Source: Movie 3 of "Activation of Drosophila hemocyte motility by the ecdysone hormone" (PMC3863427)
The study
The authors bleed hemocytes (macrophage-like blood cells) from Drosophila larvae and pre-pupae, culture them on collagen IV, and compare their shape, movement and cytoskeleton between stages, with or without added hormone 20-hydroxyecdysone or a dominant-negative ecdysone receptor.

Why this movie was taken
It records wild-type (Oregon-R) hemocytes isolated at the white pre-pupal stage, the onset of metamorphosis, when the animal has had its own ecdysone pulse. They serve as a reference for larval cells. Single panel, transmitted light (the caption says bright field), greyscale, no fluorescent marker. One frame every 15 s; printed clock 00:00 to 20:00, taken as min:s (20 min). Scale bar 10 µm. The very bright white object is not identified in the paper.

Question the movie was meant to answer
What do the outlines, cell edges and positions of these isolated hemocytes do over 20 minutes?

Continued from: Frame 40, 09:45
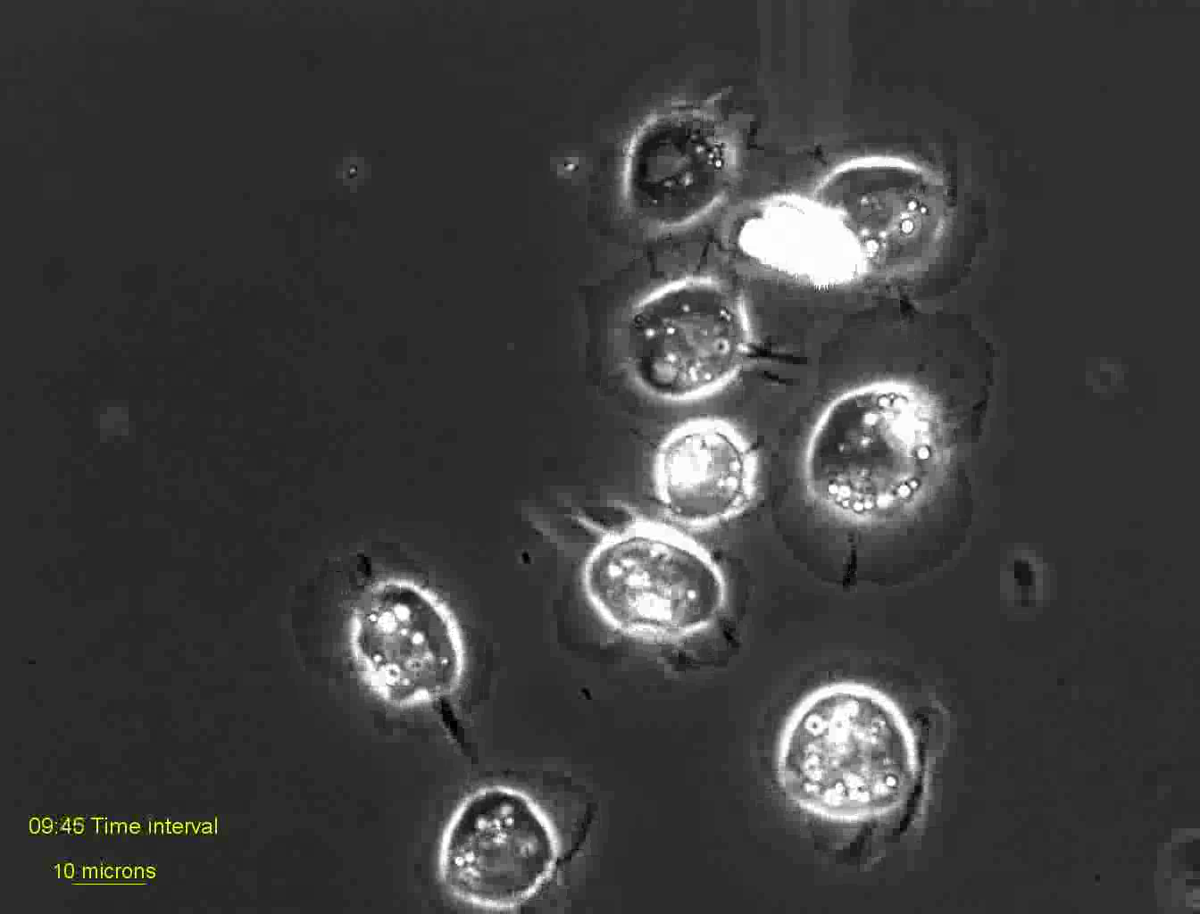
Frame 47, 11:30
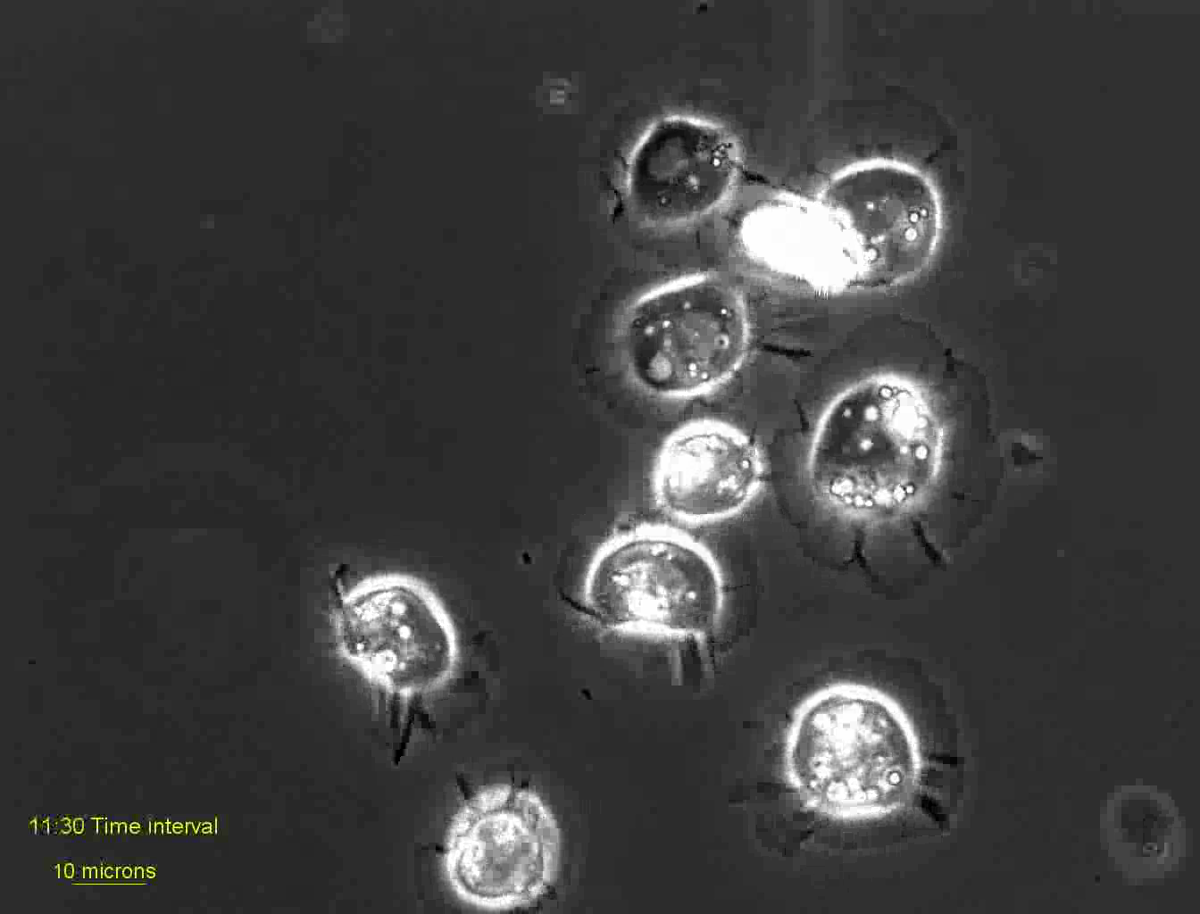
The hemocytes abandon another set of fronts, and one gives up nearly all its spread area. The lowest cell draws its right-hand lamella into short spikes by 10:30, then becomes a bright, compact body by 11:00. Probably cortical contraction, plus failed adhesions, made it thicker; the compact round cell may be in a similar state.

The leftmost cell loses its broad upper-left sheet to folds by 10:30, and its single tail gives way to several spikes, undoing its front-and-rear geometry. The central oval cell's blurred processes turn dark and sharp, supporting the idea that they were lifted and then settled; they vanish between 11:15 and 11:30. Its lower edge becomes concave, then straight, between strands at both corners, as if contraction pulled it taut between anchors.

Growth continues elsewhere: the upper-right cell spreads roughly 9 µm of lamella upward, and the lower-right cell refills its crumpled flank. The upper-left cell again tapers into a strand toward its neighbour. Bodies still barely travel.

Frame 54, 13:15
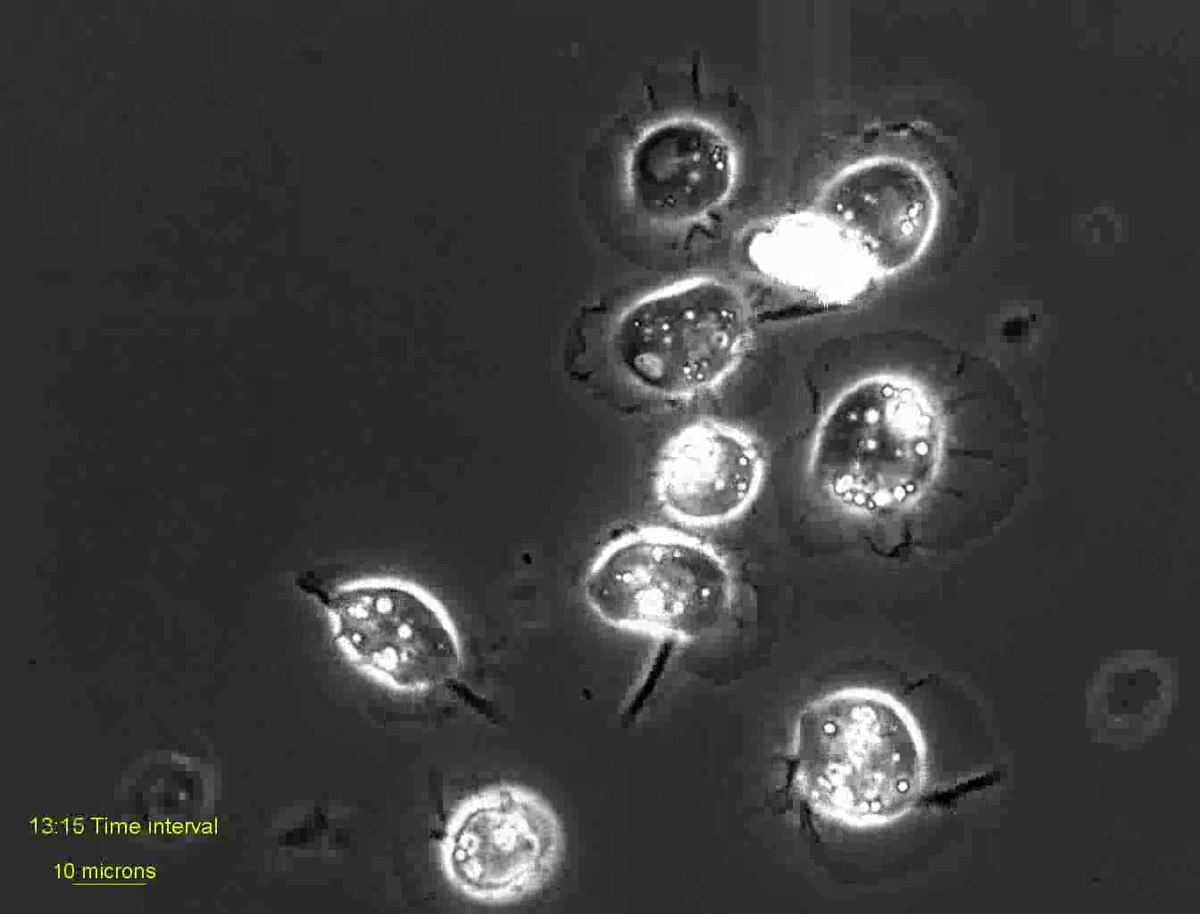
The hemocytes now gather several folds into single thick rods, concentrating retraction at one or two points while lamella grows beside them. The central oval cell shows the sequence: parallel strands below it converge from about 12:45 into one rod roughly 12 µm long, and its once-straight lower edge tapers to the rod as the left-corner strand is lost. The lower-right cell and the cell just below the upper-left one bundle their strands likewise. Probably contractile actin zips neighbouring folds together while their tips stay attached. The lower-right body stretches about 1 µm toward its rod after 12:30, as tension along the rod would predict.

The leftmost cell becomes a spindle with a process at each pole by 12:45, suggesting opposed tension rather than one front.

Next to these rods, the lower-right and central oval cells spread smooth lamella at up to about 3.5 µm/min. The largest lamella advances about 4 µm on its right while its lower spikes join and crumple inward. The upper-right cell first spreads further, then loses about 7 µm of its upper sheet between 12:45 and 13:15, much faster than it grew. The upper-left cell drops its strand toward its neighbour and refills its margin by 12:30. The lowest cell stays compact. No cell travels far.

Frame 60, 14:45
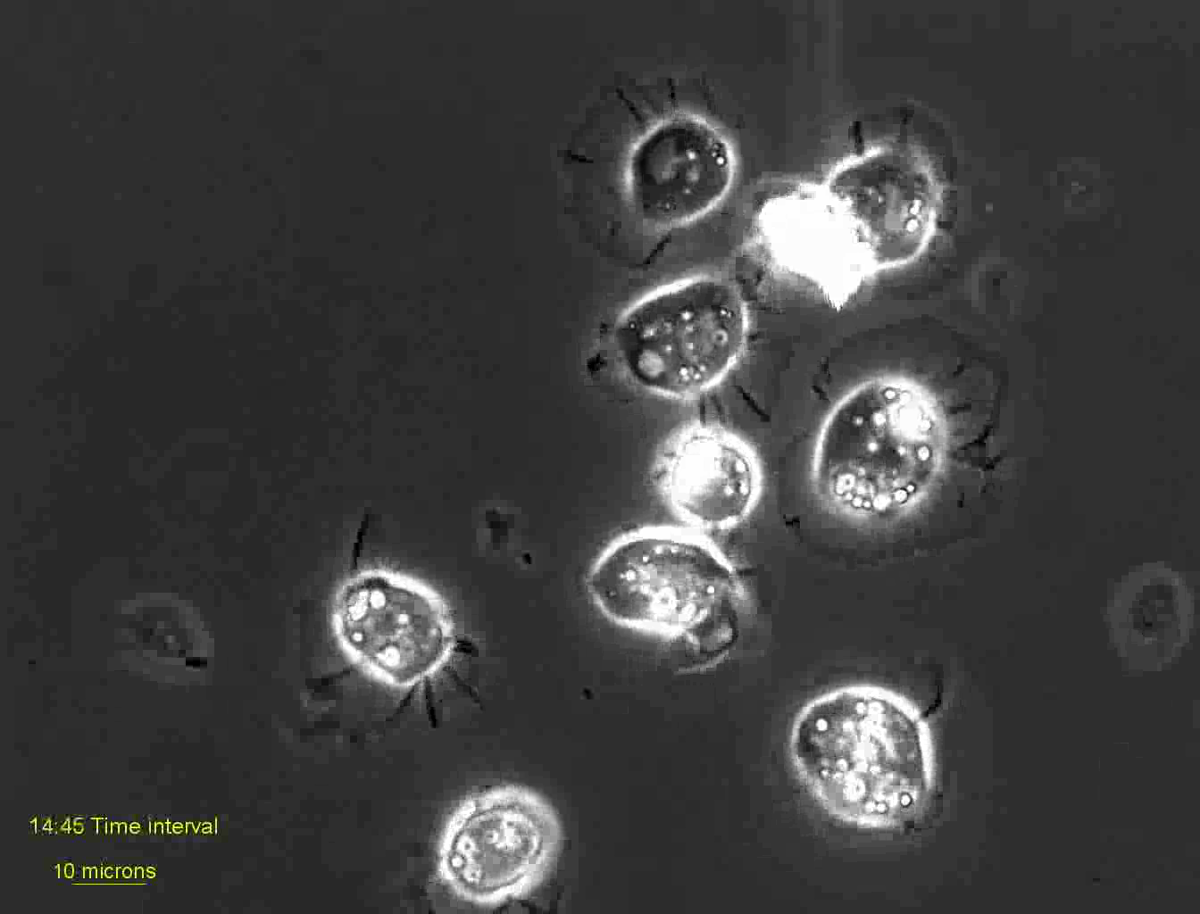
The hemocytes now dismantle the rods they had just built, often abruptly, so bundled folds are temporary and do not become lasting tails. The lower-right cell loses most of its rod and the roughly 10 µm of lamella around it within the first 15 s; by 14:00 the rest is a crescent fold against the body and a shrinking spike above. Its body has crept about 2 µm toward the rod side since 12:30 and does not spring back sideways, so the rod probably tugged the cell a little before its anchor failed. The central oval cell keeps its rod until 14:00 and has only a faint stub by 14:15. Its body is not dragged along and flattens where the rod had joined, probably because the tip adhesion failed under contractile tension. Its right lamella meanwhile crumples into a curled, bright-edged flap, perhaps sheet lifted off the collagen.

The leftmost cell turns its spindle into a rounder body with several separate spikes as its upper process swings upright, so its two-point tension is redistributed rather than strengthened.

The largest lamella smooths its lower folds, but from about 14:00 its right margin gathers into a branched knot. The upper-right cell finishes folding its upper sheet against the body, then partly spreads it again. The lowest cell stays compact, and no cell migrates.

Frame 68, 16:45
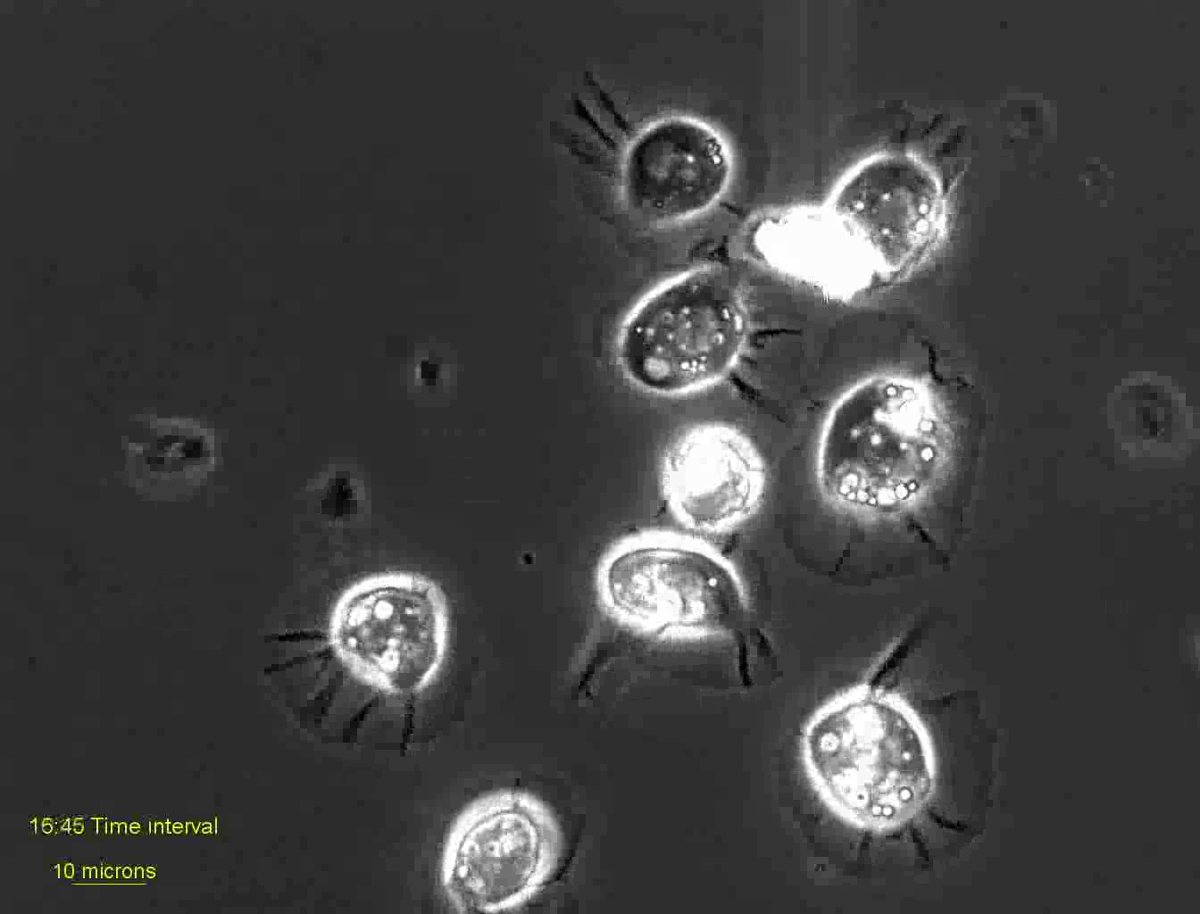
The hemocytes now swing back toward spreading, refilling flanks they had just lost, so collapse leaves the protrusive machinery intact. The lower-right cell, almost bare at 14:45, regrows about 9 µm of lamella on its right by 16:45, while two parallel folds above it converge between 15:30 and 16:00 into one rod, repeating the bundling seen earlier.

The largest lamella extends its knot into a ridge along the right margin by 15:45. The ridge then shortens upward as smooth sheet passes it, probably actin-driven growth reopening a fold.

The central oval cell turns its curled flap into a dark process, then by 16:30 anchors a sheet between two corner strands. The leftmost cell forms a tail, then replaces it with a spiked fan after 16:00. In contrast, the upper-right cell spreads, then collapses between 16:00 and 16:30.

Unattached bodies drift roughly 25 µm past these stationary cells, supporting firm overall adhesion despite unstable edges.

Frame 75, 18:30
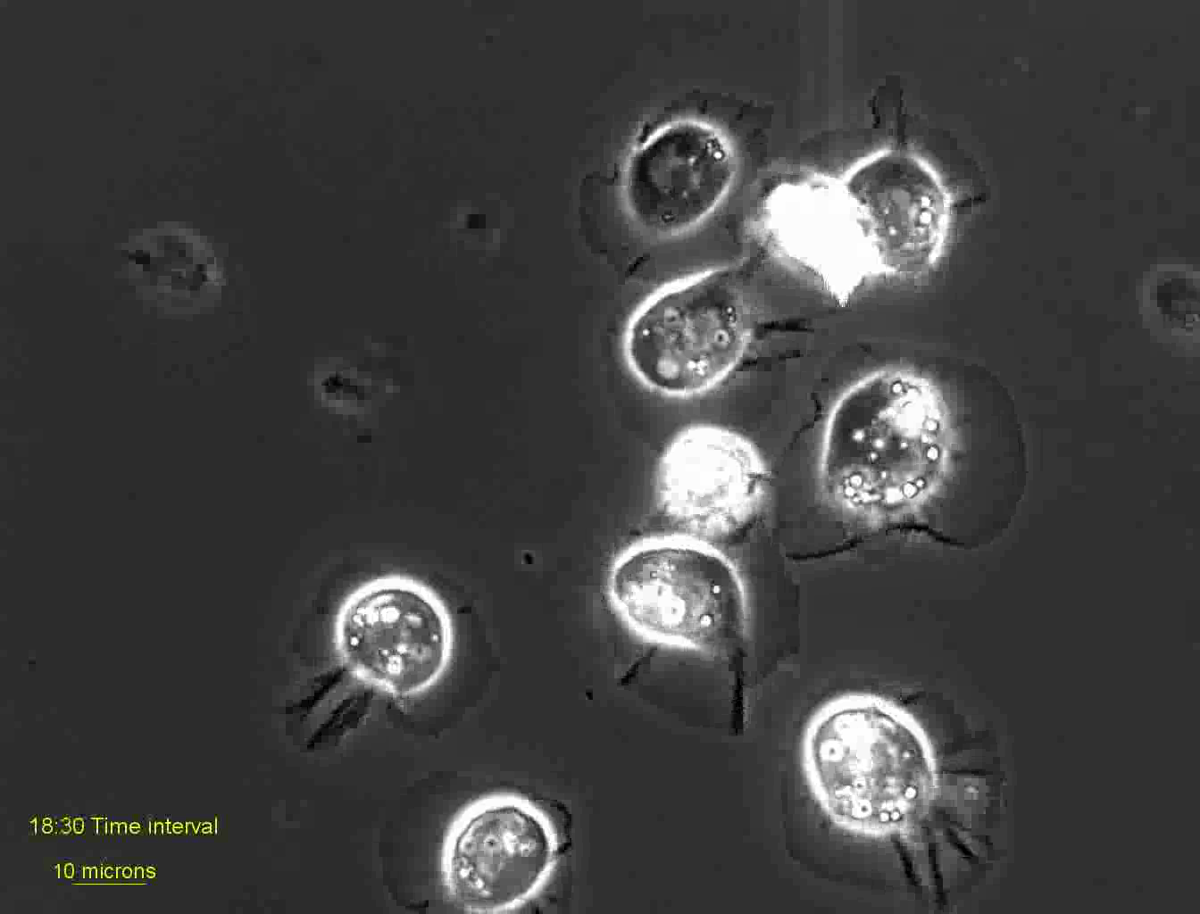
The hemocytes continue to recover spread area. The lowest cell, compact since 11:00 apart from a narrow, curved rim on its right, puts out a smooth left lamella about 6 µm wide by 18:00 and 8 µm by 18:30. Its rounding was therefore reversible, which argues against death or lasting detachment; actin-driven spreading probably resumed once cortical tension eased.

The leftmost cell gathers its spiked fan into a few thick strands on one side as smooth lamella spreads opposite, again front-and-rear geometry without travel. The uppermost left cell repeats the folding cycle: its spikes merge into one rod by 17:30, the rod swings upright and is gone by 18:15, and lamella surrounds much of the body. The upper-right cell also refills its margin by 18:00.

The largest lamella advances about 6 µm on its right, losing its upper ridge, while its lower margin bows inward between two spikes and becomes one continuous ridge by 18:00. This looks like contraction pulling an edge taut between anchors.

The central oval cell's left strand blurs, swings upward and disappears by 18:15, probably freed from collagen, as lamella grows on its right. The lower-right cell instead gathers its right sheet into radial folds. Bodies still do not travel.

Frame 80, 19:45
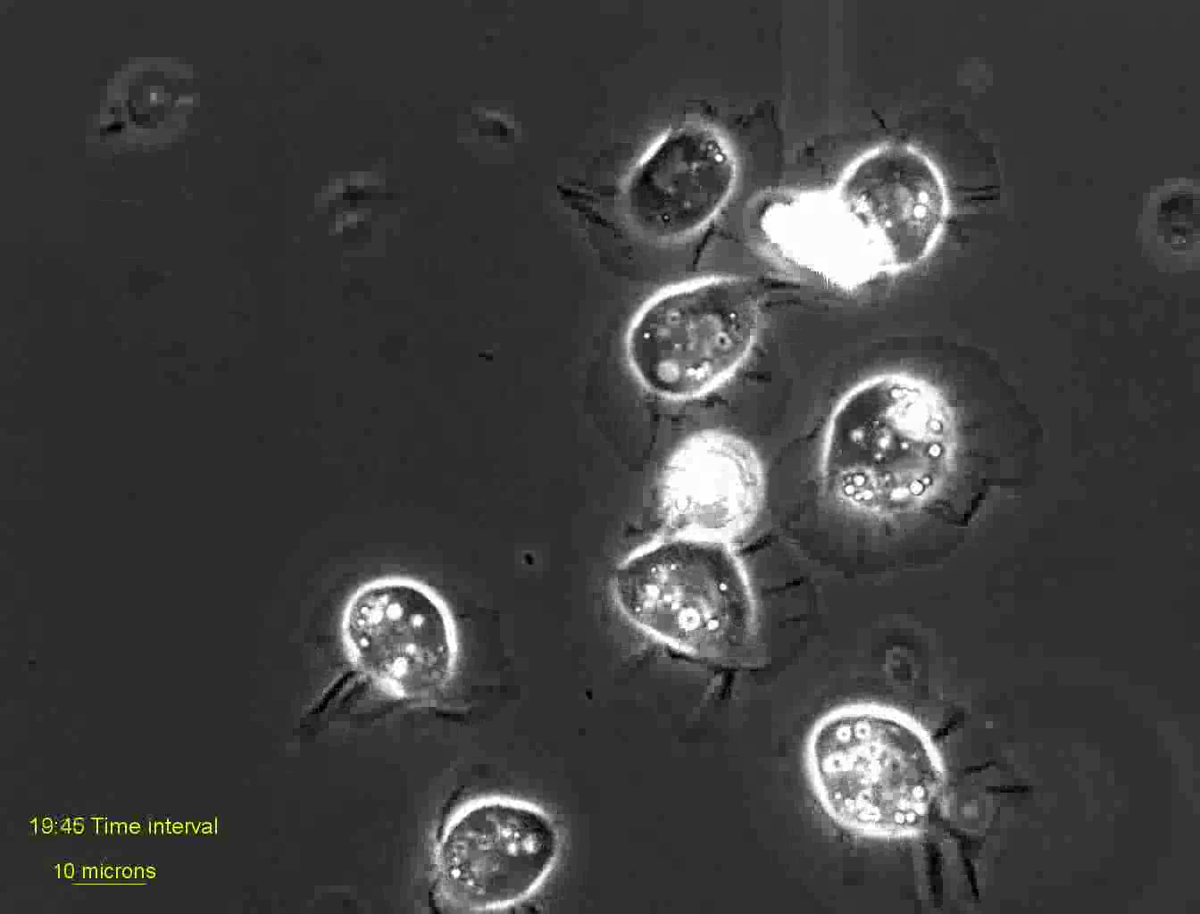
The hemocytes swing back toward retraction, so the recovery just noted was only a phase. The lowest cell loses most of its regrown left lamella by 19:45, keeping a dark fold against its body. The lower-right cell gathers its sheet into thick rods, and the uppermost left cell folds its left flank into spikes. The central oval cell flattens its top against the compact cell from about 19:00, probably renewing the contact seen around 07:30. It becomes angular as its lower sheet folds up and its left corner strand fades, while the right strand shortens but remains.

The largest lamella does the opposite: its lower ridge dissolves by about 19:15 as smooth sheet advances roughly 6 µm, leaving an angular fold at the right. That again fits actin-driven growth reopening a fold.

Unattached bodies drift over 20 µm while attached bodies barely move. Across nearly 20 minutes, these pre-pupal cells turn over their edges vigorously without sustained polarity; even the two bodies that have moved most, the central oval and lower-right cells, have crept only about 5 µm. Whether ecdysone caused this activity cannot be judged without larval cells for comparison.

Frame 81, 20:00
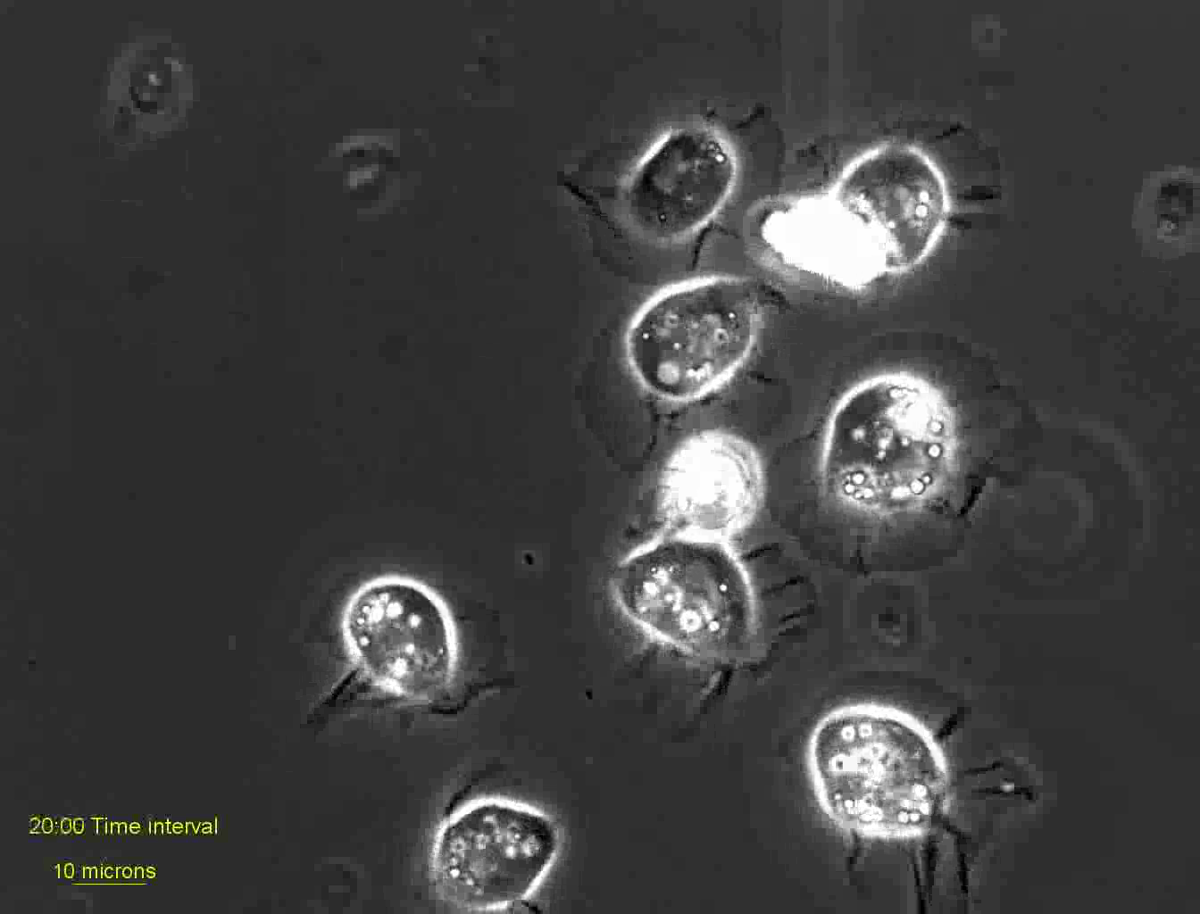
The hemocytes spend these last 15 seconds tightening folds at their edges, continuing the retraction phase. The leftmost cell draws its paired strands into a narrower tail and gathers its opposite edge into a thick, kinked fold. The uppermost left cell similarly merges its left spikes into one main rod, consistent with contraction drawing neighbouring folds together. The central oval cell's right lamella gains sharper radial spikes, some hooked near the margin, suggesting that the sheet is starting to buckle between sites that still hold.

The largest lamella simplifies its angular fold into a short rod and gains a small spike at its lower margin, but keeps most of its area, so its recent spreading has stalled rather than collapsed.

The attached bodies stay in place, and the cell pressed against the compact one keeps that contact. The movie therefore ends with active, unsynchronised edge turnover but no migration; it cannot show whether these cells would travel over longer times or in the animal.

